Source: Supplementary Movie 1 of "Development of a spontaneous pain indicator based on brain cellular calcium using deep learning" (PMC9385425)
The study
The authors image calcium in brain cells of awake, head-fixed C57BL/6 male mice by two-photon microscopy, and train a bidirectional recurrent neural network (AI-bRNN) to estimate spontaneous pain from the traces.

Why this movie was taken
To illustrate running the trained network on recordings over time. Top row: mouse labelled spontaneous neuropathic pain (in the paper this model is partial sciatic nerve ligation of the right hind limb; day after surgery not stated). Bottom row: sham control, labelled non-pain. Columns: left, infrared camera view of the mouse under the objective, with a movement trace (A.U.) below; middle, green calcium fluorescence (probably GCaMP6s in layer II/III neurons of left primary somatosensory cortex, hind paw area; brighter means higher calcium), with mean calcium signal intensity below; right, red trace of the network's predicted pain ratio. S1 imaging was at 4.4 Hz, typically 2 min per session; playback speed and scale are not stated.

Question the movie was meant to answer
How do movement, calcium signal and the network's predicted pain ratio behave over time in each mouse?

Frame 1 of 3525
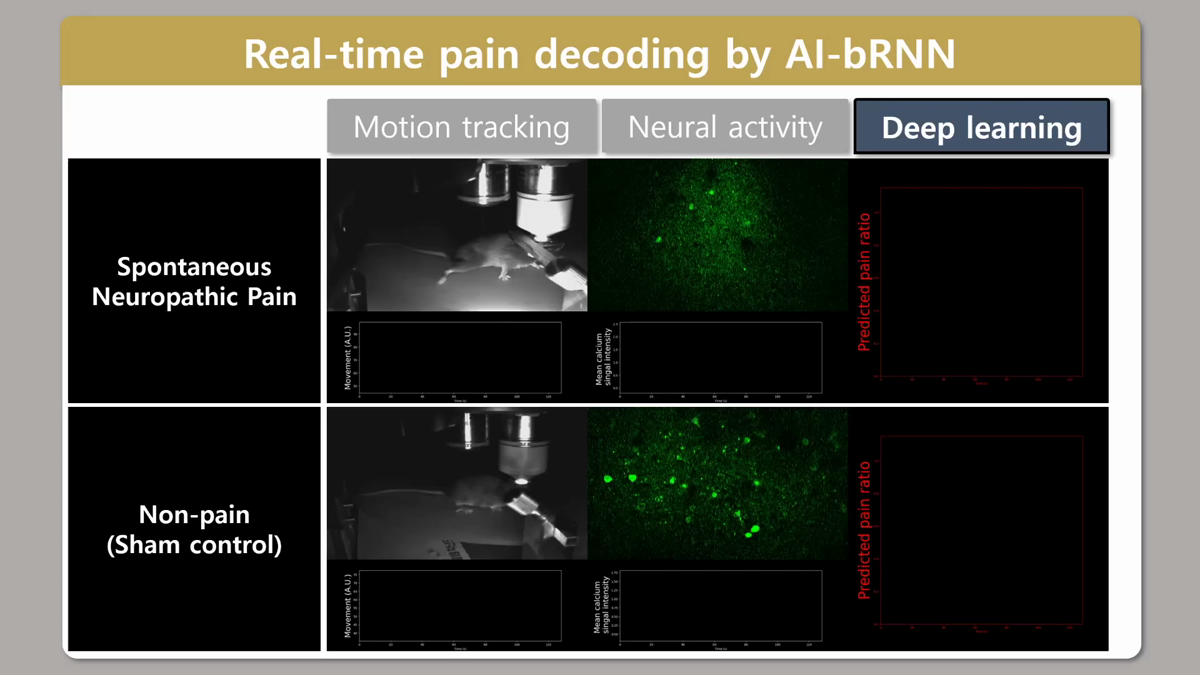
The system is a pain-processing circuit in two awake, head-fixed mice, read out at the primary somatosensory cortex. Sensory neurons from the hind paw signal through spinal cord and thalamus to S1, where layer II/III neurons combine that input with signals about movement and arousal. When these neurons fire, calcium enters through voltage-gated channels and the indicator, probably GCaMP6s, brightens, then fades over roughly a second or more, so it reports bursts better than single spikes. In other work, partial sciatic nerve injury causes ectopic firing in damaged and neighbouring afferents and weakens cortical inhibition, which can raise S1 activity without any stimulus. The test is whether such ongoing activity marks spontaneous pain, and whether it can be separated from activity that accompanies movement.

All traces are still empty, so this frame gives only a starting state. In the nerve-injured mouse, a few somata stand out from a diffuse haze, probably neuropil; the dark round gap is probably a vessel. In the sham mouse, more somata are bright, some ring-shaped because the indicator is largely kept out of the nucleus. That does not show the sham cortex is more active: expression, focus and window clarity also set resting brightness, and evenly filled cells may simply overexpress indicator.

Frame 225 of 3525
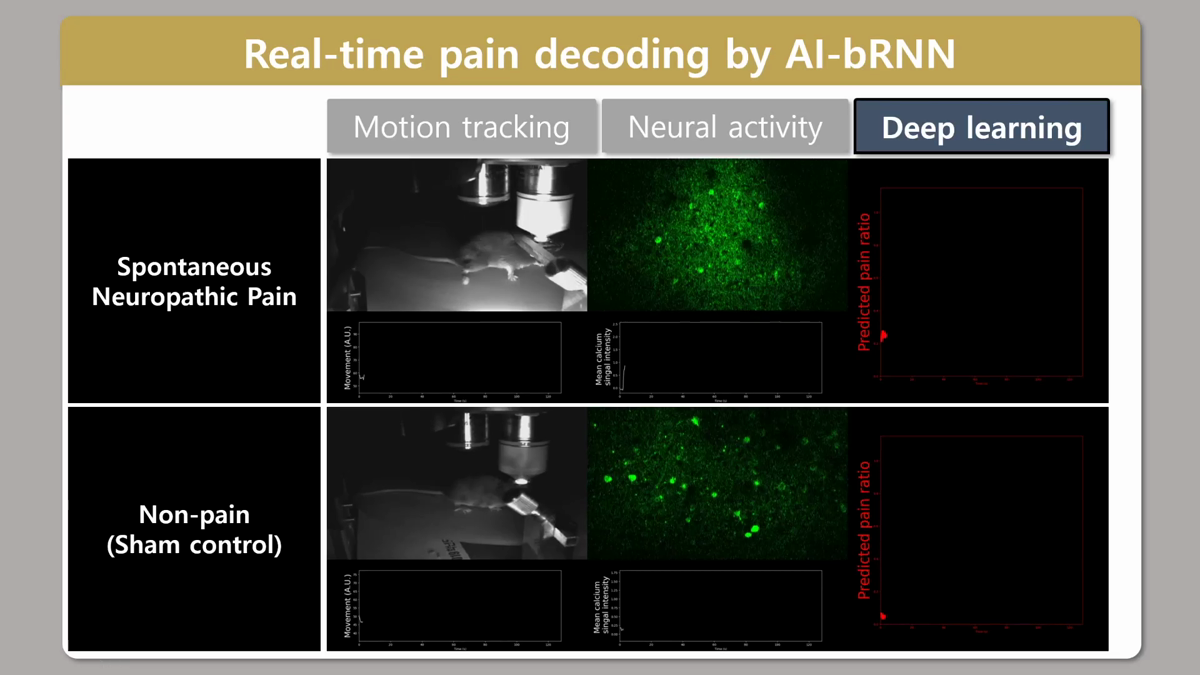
Many layer II/III neurons in the nerve-injured mouse have just become active together. Somata that were hard to pick out now stand out, and the surrounding neuropil, where axons and dendrites mix, brightens with them. The mean calcium trace stays near baseline, then climbs to roughly 0.8 in little more than a second. A rise this fast and widespread probably reflects shared input to S1 rather than a few cells firing independently. Both the trace and the imaged field start to rise up to a second before the mouse shifts its limbs and its movement trace deflects. Paw feedback is therefore less likely to have started it than arousal, preparation to move or ectopic afferent activity, if the displays are well aligned. A slight change in depth once the mouse moves may add to the new somata.

The sham cortex shows only small changes in individual cells, and its mean signal stays low. The network scores the injured mouse at about 0.2–0.25, against near zero for sham. That score was already present before the surge, so this burst alone does not visibly set it.

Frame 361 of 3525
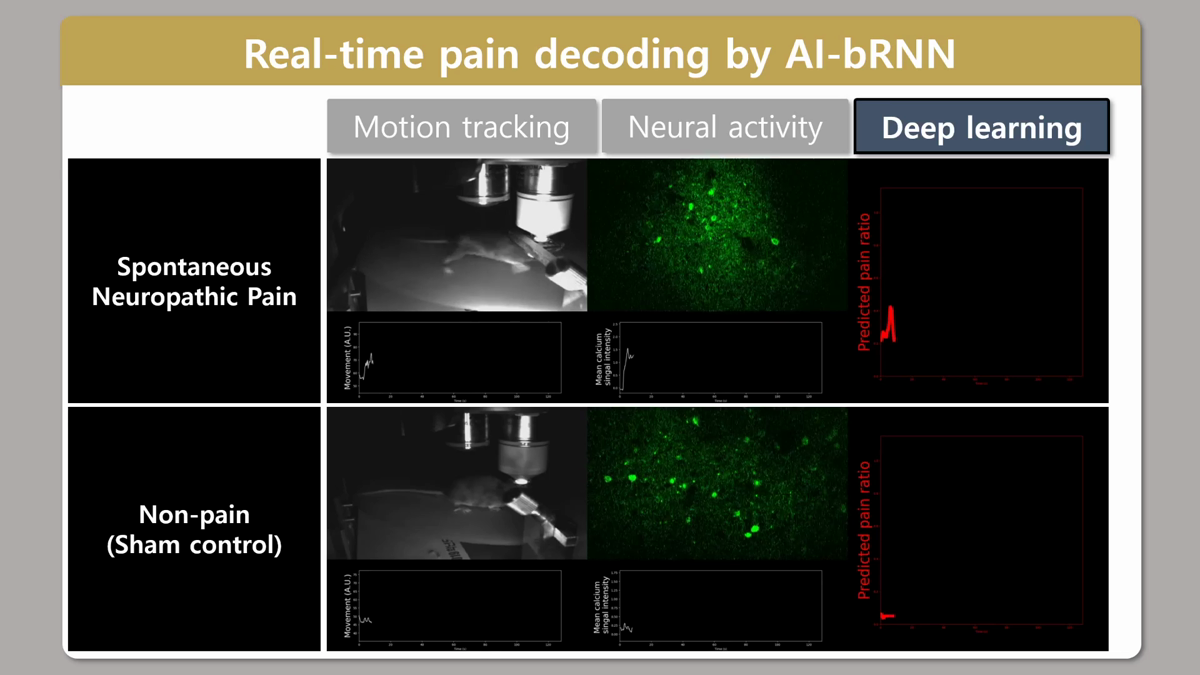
The burst in the injured mouse's S1 has peaked and is partly subsiding. Mean calcium climbs to about 1.5, then drops and holds near 1.2. The neuropil haze brightens, then dims, while several ring-shaped somata stay bright. Probably the shared input eased while some neurons kept firing, though the indicator's slow decay would also prolong their signal.

The mouse is now clearly moving, extending its body and repositioning its limbs, and its movement trace keeps rising after calcium has peaked. Paw feedback, motor signals and arousal could therefore drive much of this activity; the movement could also be a response to pain, which the frames cannot tell apart.

The pain score rises to about 0.4 around the calcium peak, then returns to about 0.2 while movement and mean calcium remain raised. It therefore follows neither one simply, and probably depends on the signal's temporal pattern. Sham activity and movement only fluctuate slightly, with the score near zero, so that mouse offers no test yet of vigorous movement without pain.

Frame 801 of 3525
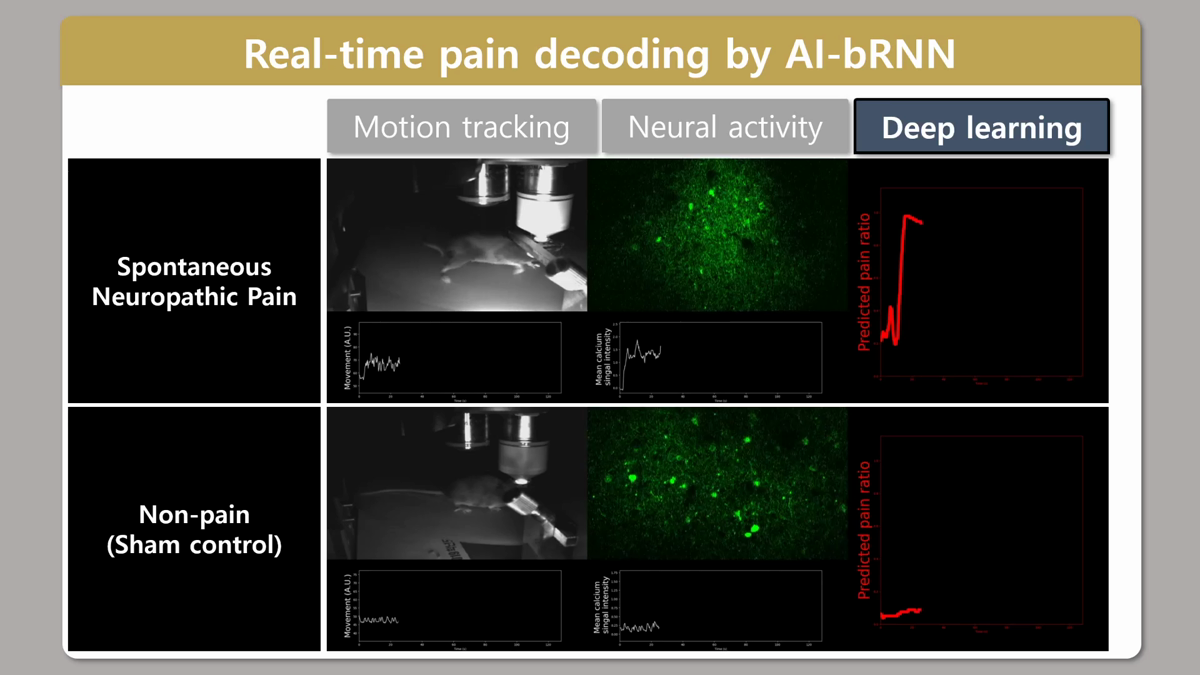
The injured mouse's S1 has moved from a burst into sustained, fluctuating activity, according to its mean calcium trace. By that measure my earlier reading that the burst had peaked was premature: mean calcium climbs again to about 1.8, falls to about 1.2, then wavers mostly between 1.2 and 1.5, lasting far longer than indicator decay could explain. The imaged field disagrees. Its neuropil fades to near its starting brightness and afterwards only flickers, while single cells fluctuate on their own, such as the ring-shaped soma beside the vessel, which fades, brightens and fades again. The trace may come from selected cells, or may not match this image closely, so a persisting field-wide drive is not shown.

The pain score starts rising around the second calcium peak, but most of its jump, to nearly 1.0, comes as calcium falls back. It stays above 0.9 at calcium levels that earlier accompanied a score of 0.2. The network is therefore probably weighing persistence and pattern over several seconds.

Movement fluctuates at a raised level without a matching jump, so its instantaneous size does not explain the score, though ongoing movement could still sustain the cortical activity. Sham calcium only flickers, and its score creeps to about 0.1.

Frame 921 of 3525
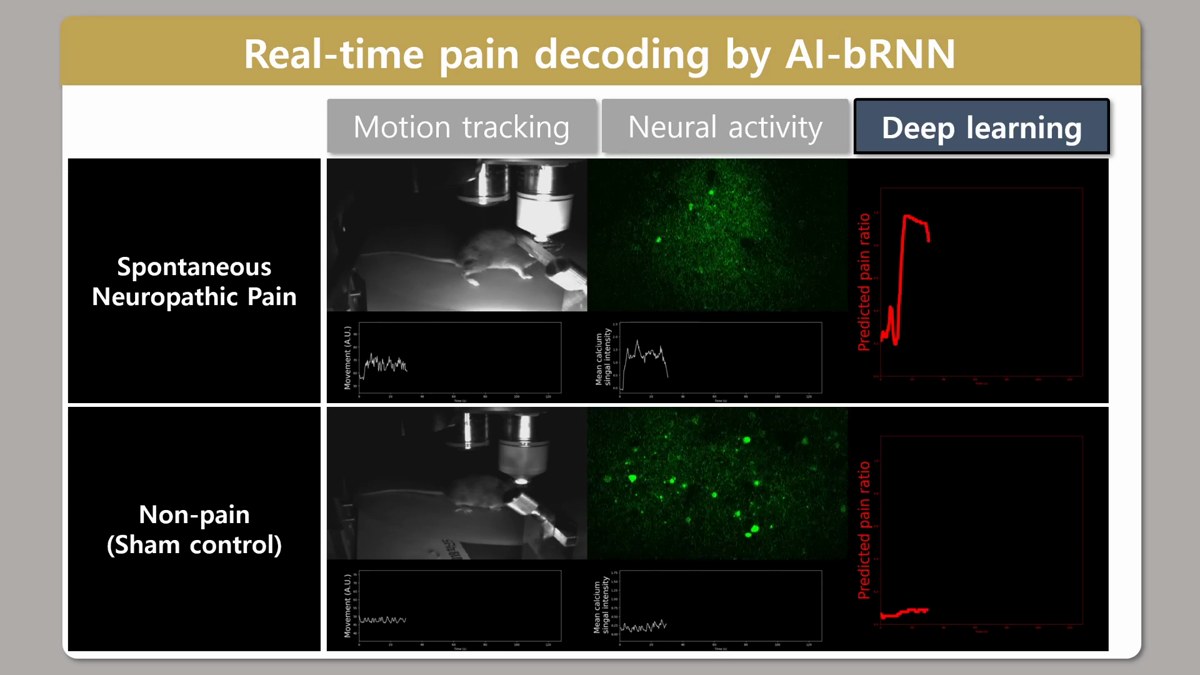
Layer II/III neurons in the injured mouse are coming out of their sustained active state, according to mean calcium, which makes one last brief peak near 1.6 and then falls to about 0.5 in roughly four seconds. The imaged neuropil dims with it, but only by about a sixth because it had already faded, and a few somata stay bright. A shared drive has probably weakened, from afferents, arousal or both. Because the indicator clears slowly, firing probably dropped faster than this signal does.

The mouse draws its stretched body into a more gathered posture. Its movement trace is still raised when calcium has already lost about a third of its height, and starts down only in the last second or two. The cortical decline therefore does not simply follow the end of movement, although a change in the kind of movement could still matter.

The pain score slips only to about 0.8, consistent with a network weighing recent history. In the sham mouse, one soma brightens while mean calcium changes little and the score stays near 0.1, so a single active cell is not enough to raise it.

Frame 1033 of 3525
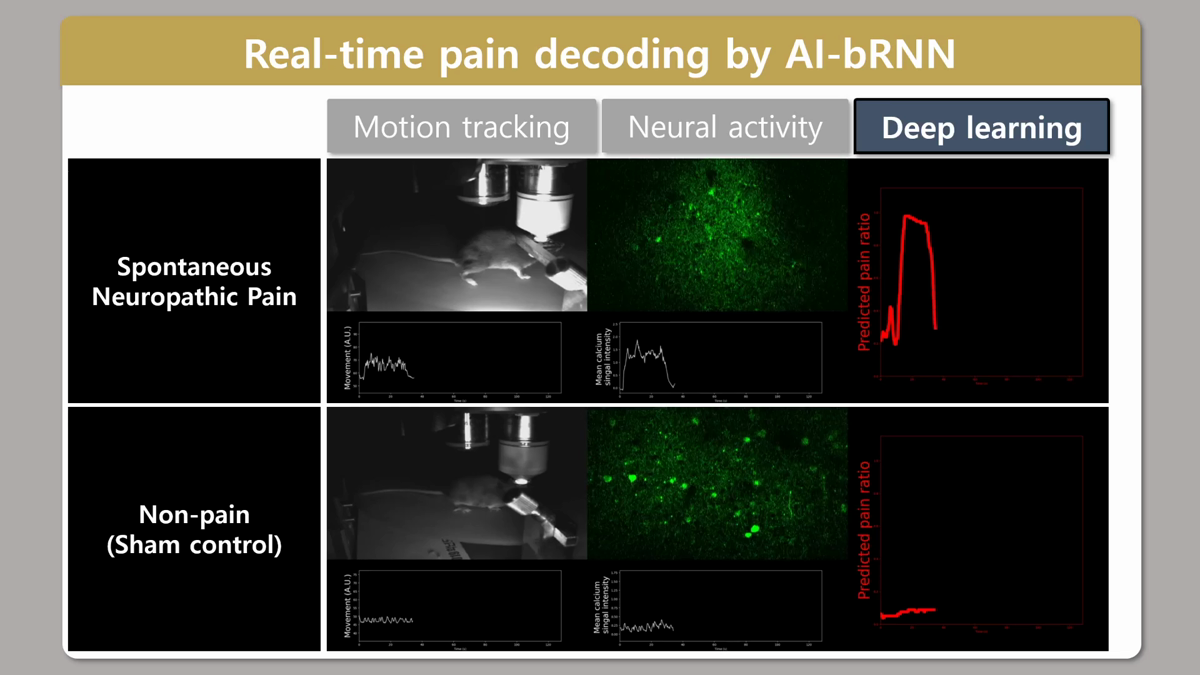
Layer II/III neurons in the injured mouse have returned to near their starting activity, so the active state was an episode rather than a constant feature of this cortex. Mean calcium falls from about 0.5 to below 0.1, then turns up slightly as the neuropil and a few somata brighten, too little so far to call a new burst.

The mouse's movement also drops to near its starting level, but only after calcium has mostly fallen. Movement therefore did not simply switch the cortex off by stopping; an arousal or pain state that fades from both is possible, though the frames cannot identify it.

The pain score falls to about 0.3, most steeply when calcium is already low. This lag supports a network scoring several seconds of history.

In the sham mouse, the neuropil brightens and a thin process, probably a dendrite, becomes visible, but mean calcium only flickers around 0.2. The imaged field and the trace therefore need not report the same cells. The score stays near 0.1.

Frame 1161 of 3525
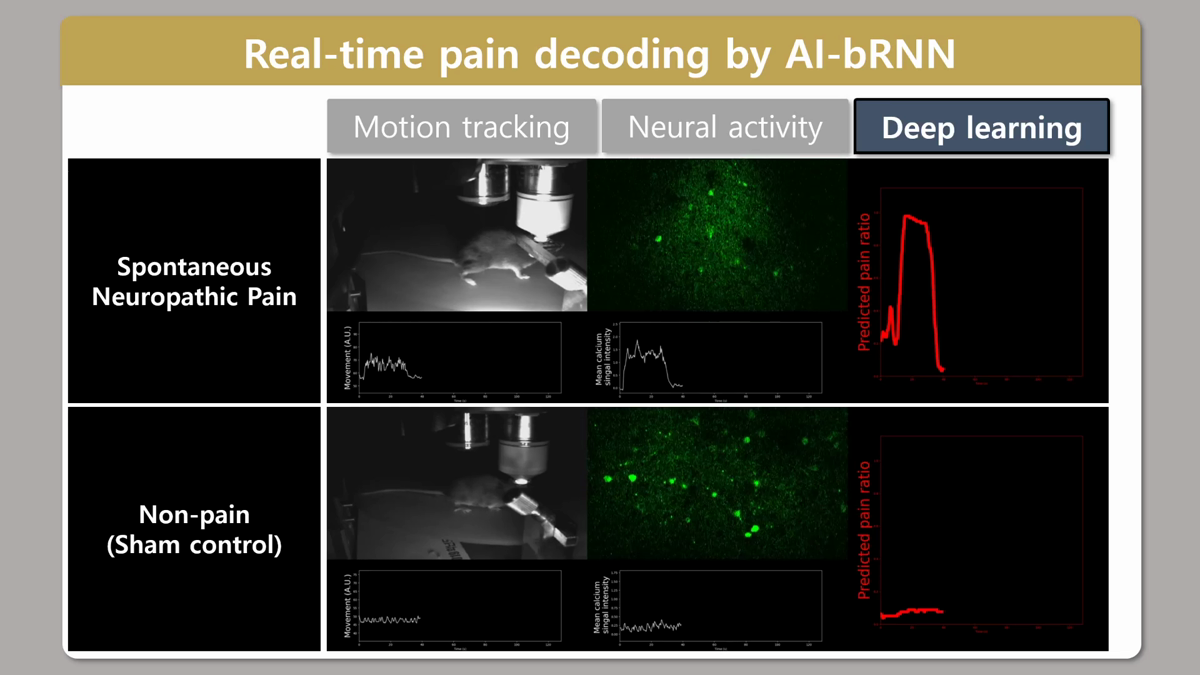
Layer II/III neurons in the injured mouse have settled into a quiet state: the slight upturn did not become a new burst, and mean calcium stays near 0.1 to 0.2. The neuropil, which had brightened a little, dims again, so shared input is probably low, while a few somata remain bright. Those may be firing or may simply hold more indicator. The mouse keeps its gathered posture and moves little.

The pain score finishes its fall to about 0.04, quickly at first and then levelling off, with calcium already low throughout. It now sits at or below the sham score, still near 0.1, although the nerve injury has not gone away. The network is therefore reading a passing cortical state rather than recognising the injured animal, which fits intermittent pain but does not prove it. Similar low calcium accompanied a score of 0.2 or more at the start, so mean level alone does not set it.

In the sham cortex, the neuropil dims after its brief brightening, with no change in score.

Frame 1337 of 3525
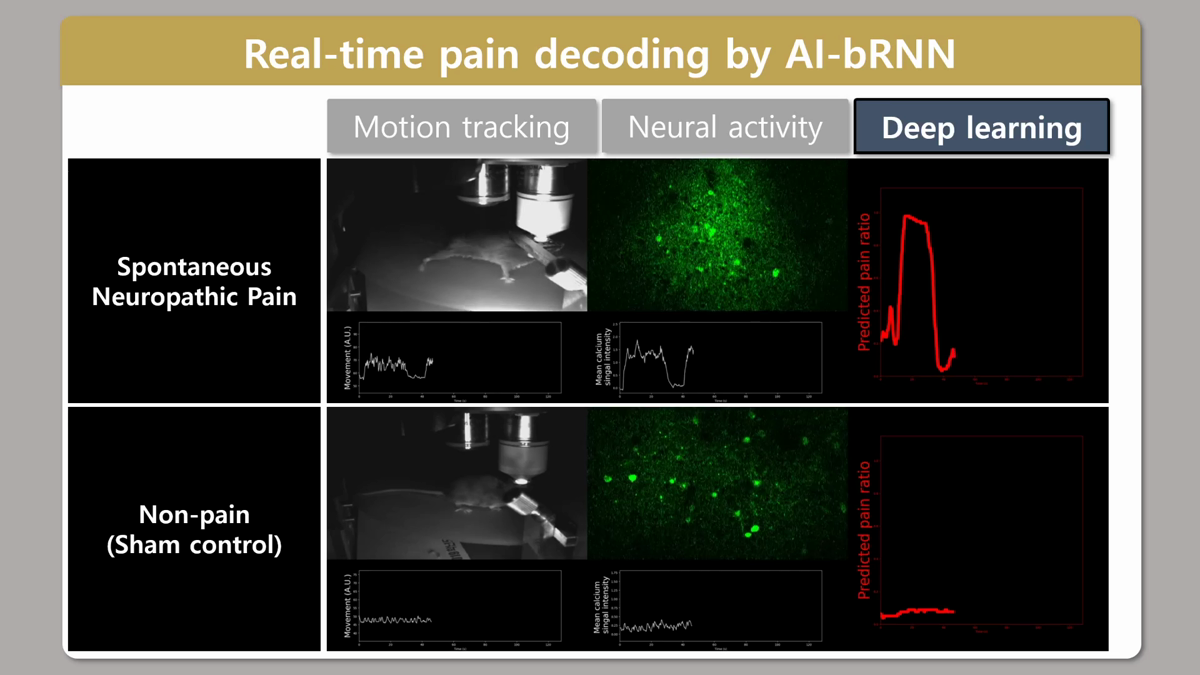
Layer II/III neurons in the injured mouse have entered a second active episode, so this cortex switches repeatedly between quiet and active states. Mean calcium climbs from about 0.1 to 1.0 within about two seconds, then more slowly to about 1.5. The image lags well behind: the neuropil stays as dim as in the quiet state for about five seconds of the climb and plateau, then brightens near the end, together with many somata and a lower soma that was faint before. Vessel and cells keep their lateral positions, so the trace may draw on selected cells, or image and trace may be poorly aligned.

The mouse stretches out and steps its limbs again, with movement rising about a second after calcium. Paw feedback is thus more likely to join this episode than to start it, while arousal, movement preparation and a pain-related drive all remain possible.

The pain score reaches only about 0.15, then dips slightly, although calcium matches its level during the earlier high score. This again suggests the network needs sustained activity. Sham calcium and score barely change.

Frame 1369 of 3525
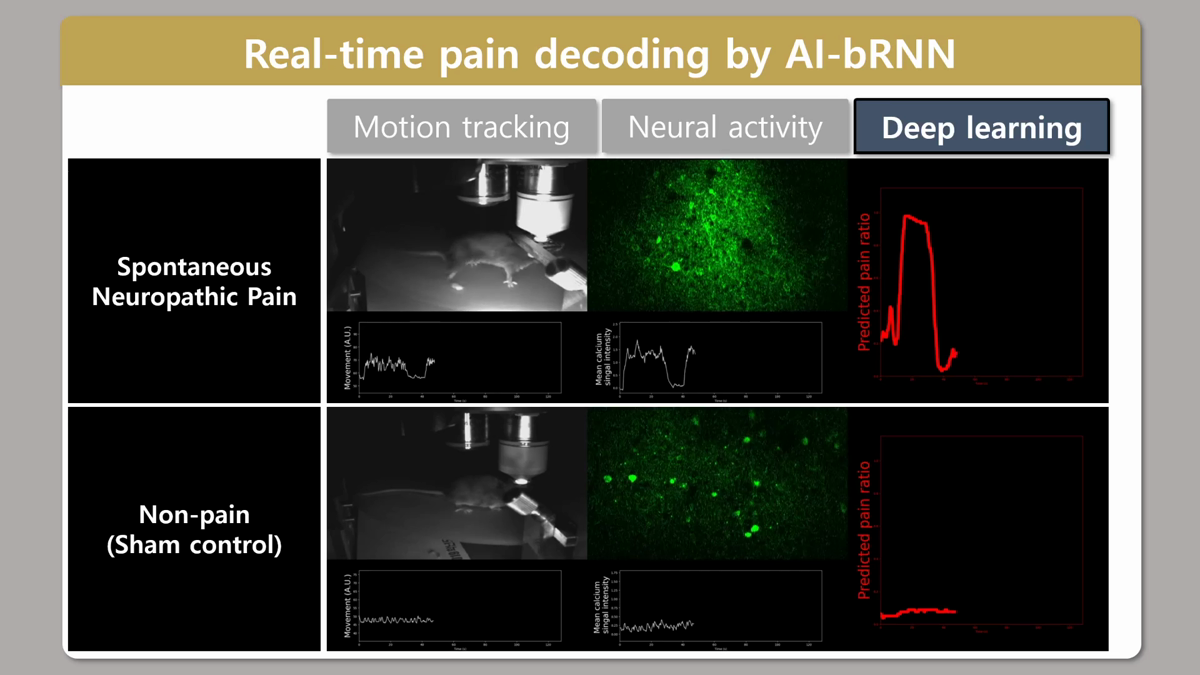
The injured mouse's S1 is still building its second active state in the image, while mean calcium only wavers around 1.5: the neuropil brightens by about a fifth across the field. Shared input therefore probably continues. The mouse keeps stretching and stepping its limbs, so paw feedback and arousal remain likely contributors alongside any ectopic afferent drive.

The set of visible neurons changes abruptly. The lower soma far from this change, which had just lit up, is gone within about half a second, and another soma on the opposite side becomes prominent as it fades. One set of cells replacing another, with a loss faster than the indicator usually clears, suggests that body movement has tilted or shifted the depth of the imaging plane. The dark vessel gap stays in view throughout, so the shift is small. My earlier use of that lower soma as evidence of returning activity was therefore weak; the broad neuropil signal is better evidence, though focus can affect it too.

The pain score stays near 0.15, so the network has not yet responded strongly to this episode. Sham activity, movement and score are essentially unchanged.

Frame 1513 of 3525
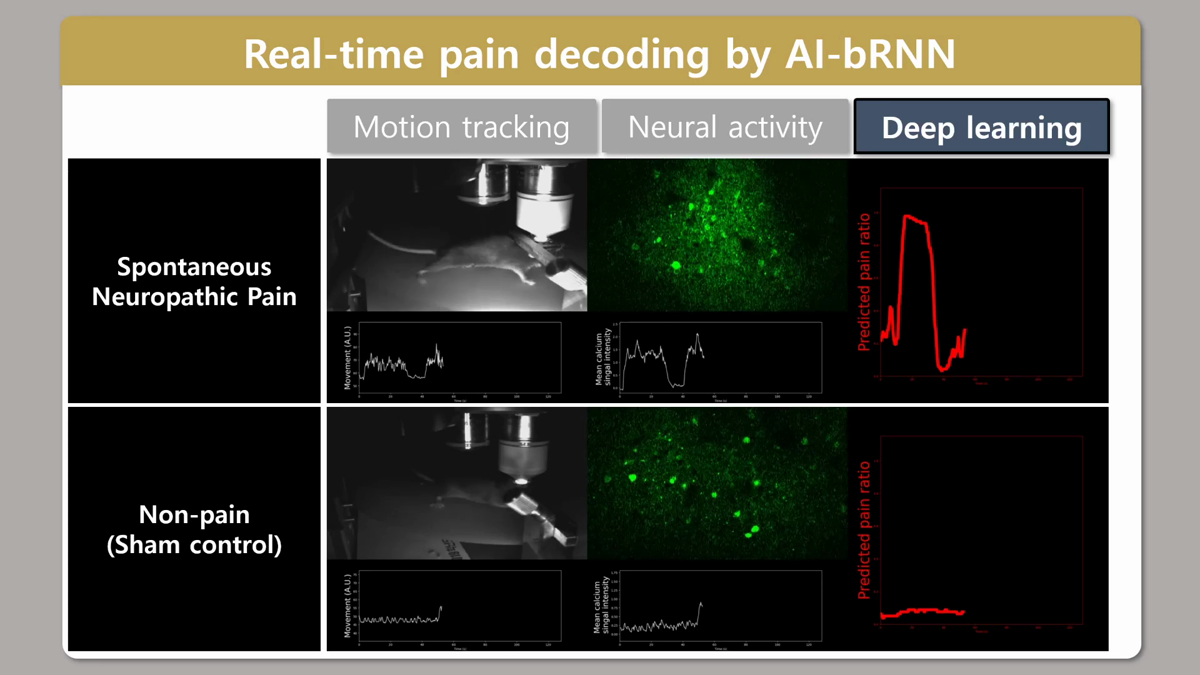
The sham mouse now moves vigorously for the first time, and mean calcium in its S1 rises along with it. The trace climbs from about 0.3 to 0.9 within two to three seconds, starting about a second before movement jumps above its flat baseline as the mouse shifts its body and limbs. Without a nerve injury, this rise probably reflects arousal and motor signals, with paw feedback joining once it moves. The imaged neuropil changes no more than its ordinary flicker, so the image does not itself show broad recruitment. A movement bout can therefore accompany a rise in S1 calcium without injury. The score stays near 0.1, but the network has lagged before, so this is only the start of the test.

In the injured mouse, calcium surges to about 2.1, the highest yet, then falls back to about 1.2 as the neuropil dims and individual somata stand out. Movement also spikes and partly subsides while the mouse keeps stepping and stretching. The pain score dips, then rises to about 0.25 after the calcium peak, again suggesting that it responds to the sequence of activity rather than its momentary size.

